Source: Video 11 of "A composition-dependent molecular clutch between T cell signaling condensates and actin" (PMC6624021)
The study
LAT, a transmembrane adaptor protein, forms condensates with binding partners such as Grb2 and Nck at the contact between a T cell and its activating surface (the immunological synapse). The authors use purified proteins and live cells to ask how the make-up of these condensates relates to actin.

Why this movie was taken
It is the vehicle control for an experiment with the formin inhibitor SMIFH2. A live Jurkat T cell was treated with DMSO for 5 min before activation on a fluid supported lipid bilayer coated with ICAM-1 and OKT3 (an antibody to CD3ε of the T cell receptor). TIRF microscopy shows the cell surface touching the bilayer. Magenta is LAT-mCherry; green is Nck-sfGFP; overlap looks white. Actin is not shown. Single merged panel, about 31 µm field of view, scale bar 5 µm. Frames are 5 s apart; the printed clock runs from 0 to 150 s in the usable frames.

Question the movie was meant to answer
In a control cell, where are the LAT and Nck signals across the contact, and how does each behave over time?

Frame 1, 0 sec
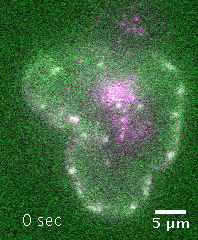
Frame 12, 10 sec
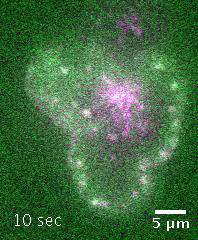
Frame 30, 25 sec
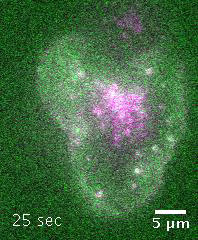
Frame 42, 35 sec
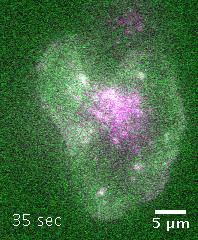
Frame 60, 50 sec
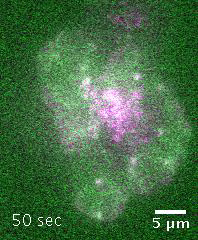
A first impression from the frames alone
Nck loss may depend on which side of the patch a condensate approaches, not only on its distance. Seen: the upper part of the patch stays relatively Nck-rich, while its lower and lower-right skirt stays LAT-rich and Nck-poor from 0 to 150 s. The upper-right condensate keeps Nck to the patch corner (about 105-130 s). The compact punctum below the patch (115-150 s) and the lower-right condensate (about 120-150 s) become LAT-rich while crossing or nearing the skirt. Inference: a fixed sector of the inner contact, with different actin, phosphatase activity or internal membrane, could strip Nck, which would explain why no single radius fits. Exceptions: the upper-left condensate became a LAT-rich spike at 60-65 s, and a lower-left border punctum kept Nck at 75-80 s. Higher local Nck haze above the patch could also hide loss there.

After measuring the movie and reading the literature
Nck haze is lopsided; side-dependent loss unproven
In this one control T cell, the membrane on one side of the central LAT cluster holds little diffuse Nck for the whole 150 s, and LAT condensates arriving from that side tend to lose Nck more often (10 of 11 tracks, against 2 of 5 elsewhere), but too few were followed, and no other cell showed it, to say that the side matters.

Three tests that the strong claim needs could not be run: a second DMSO cell, uncompressed channels, and an actin or organelle marker. What follows concerns one cell.

LAT condensates form at the edge of a T cell contact with Nck in them and shed Nck as they travel inward. The source paper pools this by radial position. The first reader suggested that the side of approach also matters.

The lopsidedness of the contact is real here. Just outside the patch, diffuse Nck relative to LAT is about 0.85-1.0 along the top and about 0.4 at the lower right, in 4 of 4 quarters of the movie, while LAT differs little with direction. It is not a channel shift. Simple shading does not explain it, because toward the lower right Nck dips and then rises under the outer lobe. The zone's centre lies about 3.5-4.5 um from the patch centre throughout. The authors' still of this cell shows the dim zone without comment.

Whether it strips Nck from condensates is undecided. A spot on bright green haze looks white, and the same spot in a dim, LAT-rich zone looks magenta. After local subtraction, near-patch condensates average 0.76 above/left and 0.67 below/right; the interval on the difference touches zero, while a wider aperture gives 0.18 with an interval just above zero. Splitting by measured haze gives no clear difference. Against my cautious reading, 10 of 11 lower/right tracks fell on coming near, and only 2 of 5 upper/left tracks did. Against the strong reading, one condensate entering the poorest haze ended at 0.81 and one at the upper right fell to 0.59.

Injected spots come back correctly in both sectors. The limit is the file: fine red and green detail is nearly shared by compression and LAT-only debris reads 0.40, so a modest effect could be hidden. My regression barely detects the published radial loss.

Both other Nck cells have uneven haze, but 0 of 2 shows side-dependent condensate ratios. The SMIFH2 cell has a low-ratio centre although its condensates keep Nck, so low haze need not mean stripping. Uneven illumination may contribute.

My reading: a stable, off-centre, Nck-poor territory superimposed on the reported inward loss. Deep LAT-bearing membrane or thinner cortex is inference; intracellular LAT polarised to the synapse is known. Mapping Nck loss against each cell's own Nck and actin map, in the raw data of the 11 DMSO cells, would settle it.

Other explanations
1) A fixed sector strips Nck from condensates (about 25%). For: 10 of 11 vs 2 of 5 tracks falling; aperture difference 0.18 [0.02, 0.32]; track 58. Against: fit interval touches zero; haze split null; regression side term -0.05 [-0.12, 0.01] and nothing separable with haze included; track 16; 0 of 2 other movies. 2) Uneven illumination or TIRF angle in green (about 10% as main cause). For: Videos 8 and 12 are also richest on the right/top-right, overlapping this cell's NE; Video 7 has an angular difference too. Against: Nck recovers beyond the zone going SE; this cell's E sector is poor whereas Video 8's E is rich; off-cell green is not highest at the top. A minor contribution is not excluded. 3) Channel misregistration: rejected. 4) Video compression: fine red and green noise correlate at 0.97-0.98, slope about 1, and LAT-only debris fits at 0.40, so spot ratios are pulled together and real differences may be understated; the smooth sector is not explained. 5) Saturation: 9-24% of patch pixels have red >=250, so ratios inside the patch are approximate.

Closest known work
Nearest, opened: PMC6624021 (source), same cell, Nck loss by radial position pooled over angle; left as new are the off-centre diffuse-Nck zone in this cell and an unproven side trend. PMC7916135 (opened at passages): LAT-mCherry in Jurkat TIRF, intracellular LAT pool polarised to the synapse near GMAP210/VAMP7 compartments; no Nck seen in those passages. PMC7049817 (opened at passages): WASP and actomyosin tension keep synapses symmetric; no Nck/LAT ratio in those passages. Abstract openings only: PMC5964120 (plasma-membrane LAT first, vesicular LAT later) and PMC12936205 (outward-moving microclusters).

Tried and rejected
First tracking threshold too low (over 100 spots per frame), discarded. Aperture without gradient correction (upper 0.73 vs lower 0.55 at 10-20 px) replaced by plane-corrected measures. Injected spots of true ratio 0.8 and 0.4 were recovered as 0.81/0.81 and 0.43/0.40 (upper/lower), so the fit is not biased by position; injection was after decoding and does not test compression, and the aperture was not injection-tested. Regression: haze alone slope 0.20 [0.04, 0.37], distance alone 0.06 [-0.01, 0.16]; side term beside distance -0.05 [-0.12, 0.01]; all three together, none separable. So even the paper's radial loss is weak in my measurement here, which shows limited sensitivity. Videos 8 and 12, Nck-rich vs Nck-poor half, overlap at all radii: inner Video 8 0.43 vs 0.53 (opposite sign), inner Video 12 0.95 vs 0.88 (same sign); poor direction was set by hand to lower-left and distance is from the LAT centre, so these are not identical tests.

